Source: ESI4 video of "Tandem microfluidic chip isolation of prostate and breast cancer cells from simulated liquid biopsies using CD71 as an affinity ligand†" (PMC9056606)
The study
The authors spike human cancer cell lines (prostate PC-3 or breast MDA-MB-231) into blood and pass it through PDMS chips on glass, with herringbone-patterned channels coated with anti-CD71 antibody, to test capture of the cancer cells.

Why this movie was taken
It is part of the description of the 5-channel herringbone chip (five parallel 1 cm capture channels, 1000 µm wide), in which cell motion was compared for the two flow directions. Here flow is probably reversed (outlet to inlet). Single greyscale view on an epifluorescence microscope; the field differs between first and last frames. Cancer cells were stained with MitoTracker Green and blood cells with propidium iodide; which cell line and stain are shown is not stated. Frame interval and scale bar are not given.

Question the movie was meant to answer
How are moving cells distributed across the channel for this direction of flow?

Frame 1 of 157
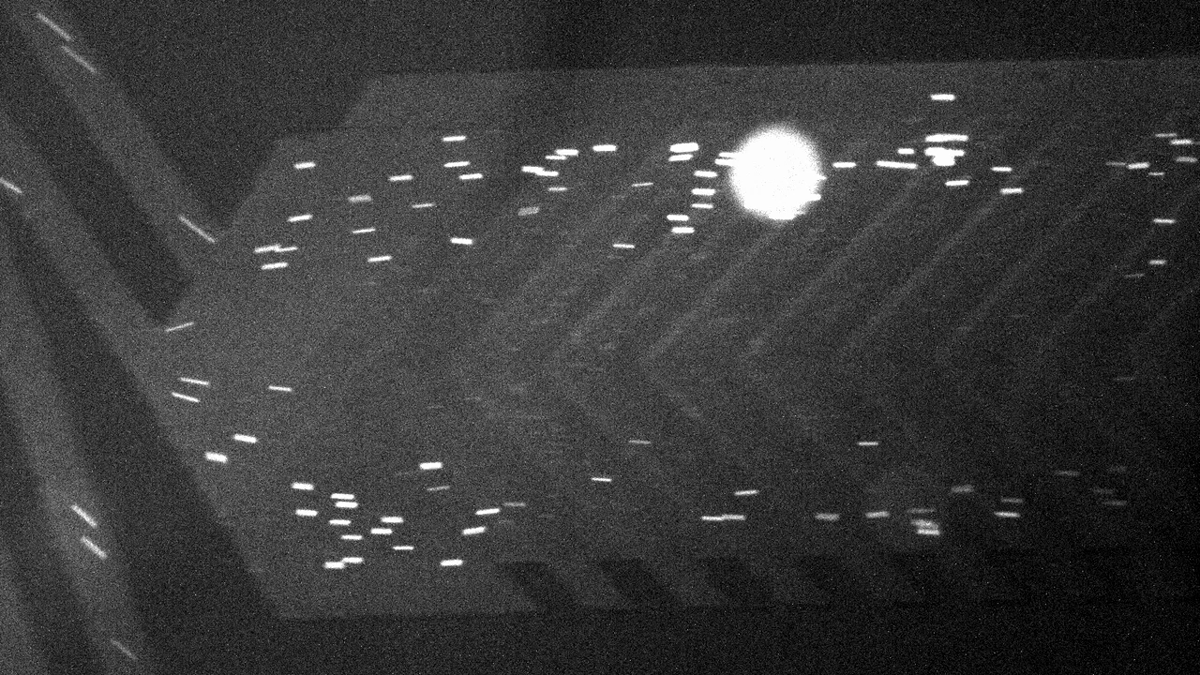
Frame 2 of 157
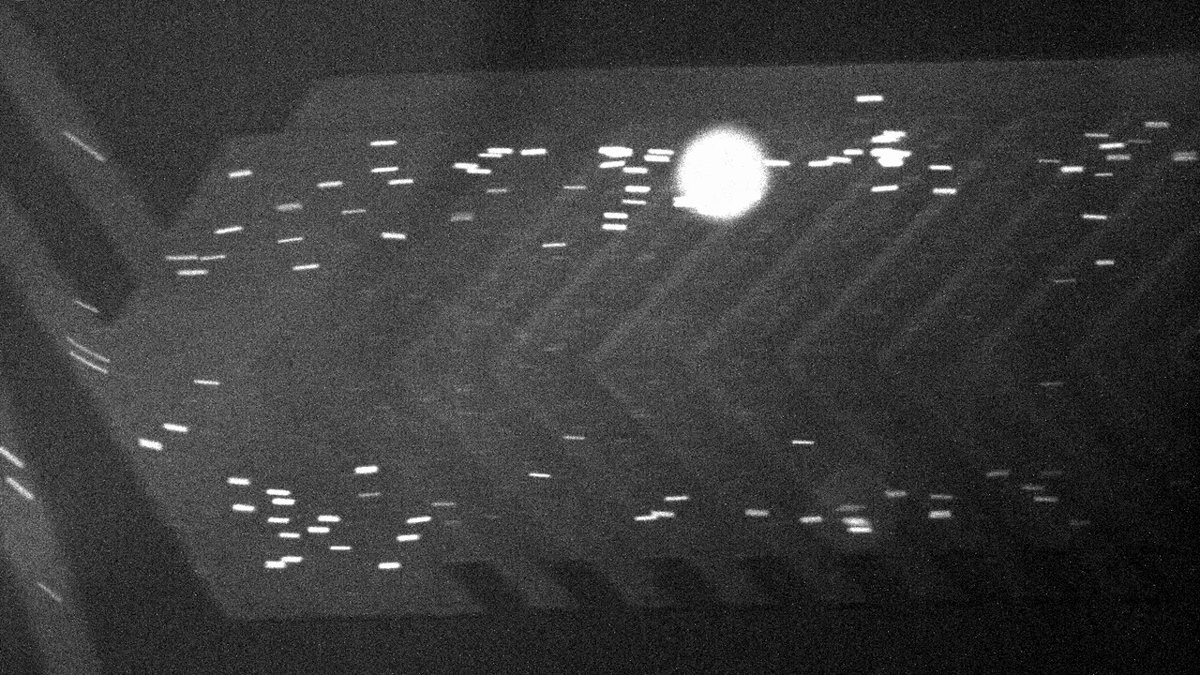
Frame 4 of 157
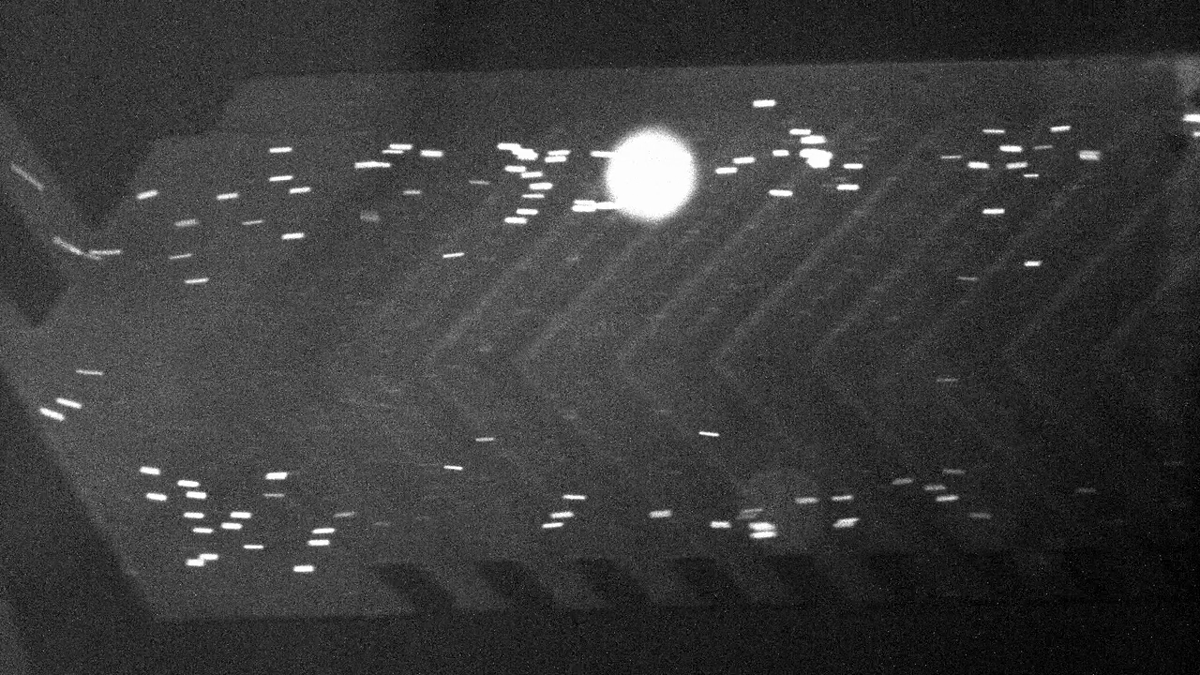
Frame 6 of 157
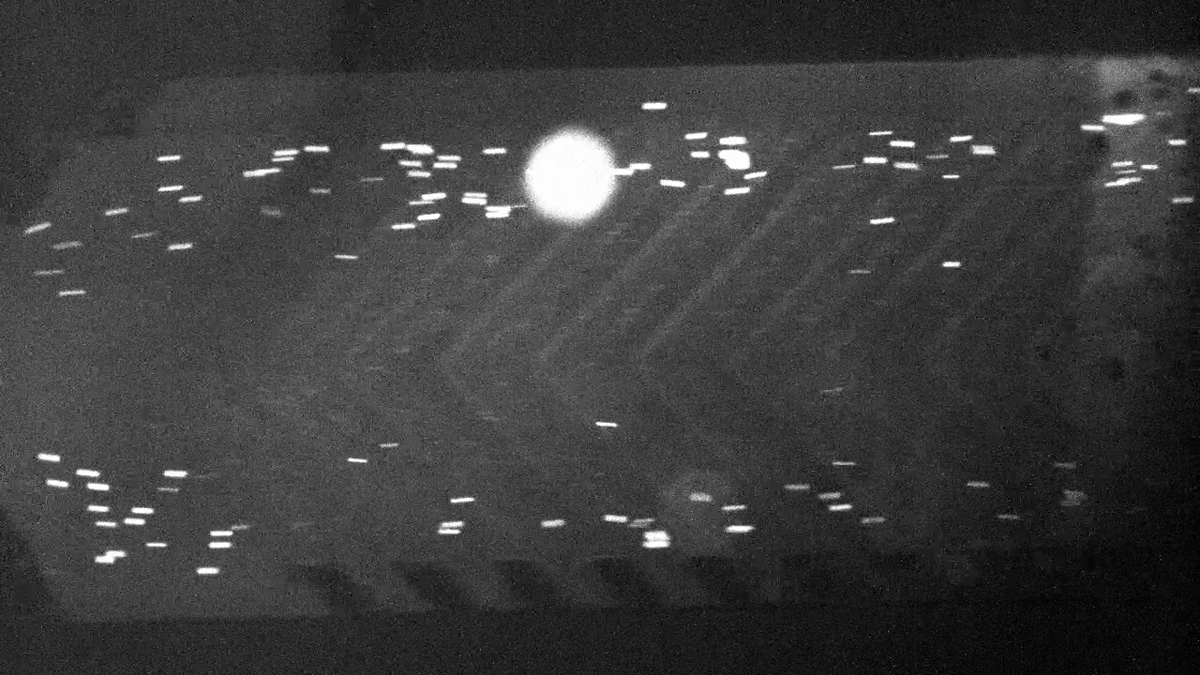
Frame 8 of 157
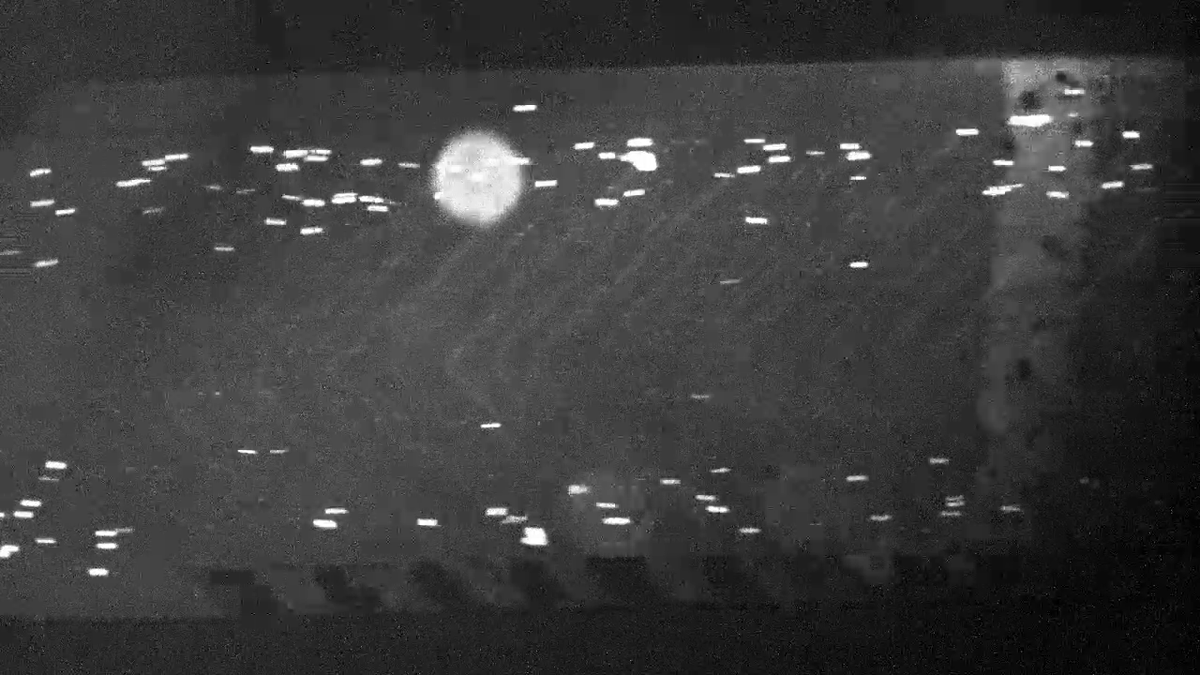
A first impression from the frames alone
Flow toward the chevron tips puts cells in two side bands, opposite to the companion run. Seen: two bands around a sparse midline occur along most of the lane, with a more scattered population near the entry. From the earlier counts, the middle two-fifths holds about 26% of cells near entry, then 16%, then 6-12%. In the companion (s003), with opposite flow, the middle holds most cells. Inference: the grooves act as a direction-dependent sorter, so choosing the inlet also chooses which surfaces cells can touch. Reversal of cell position suggests most cells share a depth range, since a uniformly filled helical flow would not concentrate them this way.

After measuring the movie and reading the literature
Reversing flow moves cells from middle to sides
In a channel with V-shaped grooves, moving white blood cells gather in two side bands in the video with flow toward the V tips and along the middle in the video with opposite flow, as the authors themselves report.

The decisive test, reversing flow in one lane, is missing. There is one recording per direction, apparently from different lanes, and no groove-free lane, bead control or depth measurement. The causal reading is therefore inference.

What is seen is clear and already in the source paper. In s004, white blood cells move toward the tips of the V-shaped grooves in two side bands. In s003, they move away from the tips, mostly along the tip line. Past the first window, 22 of 230 tracks in s004 are in the middle two-fifths of the channel, against 166 of 230 in s003. The grooved windows do not overlap: 3-22% in s004 and 50-80% in later s003. Wrong-direction tracking gave few tracks except in one drifting s003 window, which I excluded.

The claimed sharpening along the s004 lane is not established. The first grooved window has 14/64 central tracks, but later windows rise and fall (trend p = 0.34), the difference disappears without the densest window (p = 0.14), and only 1/16 entry-chamber tracks is central. In s003 focusing does increase, from 26/57 to 166/230.

Upper-half drift supports groove flow: 93/118 cells move toward the wall in s004 and 44/58 toward the midline in s003. In the lower half s003 agrees, but s004 is not significant. A groove-free strip beside the upper wall shows almost no drift, in 22 and 11 tracks. The divide follows the tips, not the channel centre.

Groove-driven secondary flow is the best explanation, about 78%. Roof grooves carrying fluid toward the tips need an outward return flow near the glass, and reversal makes it converge. Related devices attribute focusing to settling near a floor. The first reader's shared-depth inference is plausible but not supported here: cell speeds are broad and brighter spots are faster, although speed is not a validated depth gauge. "Sorter" is too strong, because only one cell class was counted. Whether reversal changes capture surfaces is untested; captured cancer cells in s001 and s002 lie mostly near the tips.

The paper states that cells are generally central from inlet to outlet (ESI3) and closer to the walls on reversal (ESI4), and blames pressure regimes from the herringbone. The supplement names the cells and directions. I opened Figs 1 and 5; neither plots moving-cell position. This check adds counts, drift and a small strip comparison to a known result.

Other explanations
1. Delivery from the side inlets. For: only 1/16 chamber tracks central in s004, and no steady build-up; left-right imbalance changes along the lane (21 upper v 86 lower in frames 105-122, 20 v 3 in frames 48-55). Against: chamber detections are 27% central, upper-half drift is outward, and s003 focuses downstream. About 13% as main cause of the bands; likely cause of side imbalance.
2. Steric ordering/hydrophoresis or lift within groove flow instead of settling. Cells are small relative to a 40 um layer, which argues against steric ordering; broad speeds leave lift or mixed depth open. About 25-30% as the reason for concentration (a variant of groove flow, not exclusive with it).
3. Lane or chip difference rather than direction: inlets and debris differ and no lane was reversed. Opposite drift over the same groove orientation argues against. About 7%.
4. Stage motion, tilt or tracking artefact: still windows, tilt correction and direction null argue against for position and upper-half drift; tilt does remove the lower-half s004 result. About 2%.

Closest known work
Nearest: PMC9056606 (source, opened): states the same effect for these same two movies. Left as new: counts, drift angles and the small groove-free-strip comparison.
PMC8392838 (passages opened): low-Reynolds herringbone and open-V floor grooves carry particles and cells to the centre, with settling to the floor as the reason; differs in groove wall, and no reversal seen in passages read.
PMC7813873 (passages opened): sinking particles moved to the centre by floor grooves.
PMC6853802 (passages opened): PDMS ceiling ridges with diverging flow near the bottom put cells in two side streams; hydrophoretic design, not reversal.
PMC12621959 (passages opened): chevrons align cells into two symmetrical streams.
PMC5096722 (passages opened): forward v reverse herringbone flow for mixing, not cells.
PMC6189968 (passages opened): slanted grooves move cells to one sidewall.

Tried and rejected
Gradual build-up of the s004 bands: my first comparison (p = 0.016) did not survive dropping the dense window (p = 0.14) or a window trend test (p = 0.34); claim withdrawn. Symmetric drift in both halves of s004: lost after tilt correction. Shared narrow depth from speed: broad spread and size-speed correlation do not support it; slow and fast upper-half cells drift alike (43/59 and 50/59 toward the wall in s004). Constant-velocity tracking lost most cells because displayed frame steps alternate; replaced. Two apparent speed classes were that frame-step artefact. s003 frames 37-59 failed the null and were excluded. Automatic still-view finding failed in s002. Absolute speed not attempted: no frame interval.

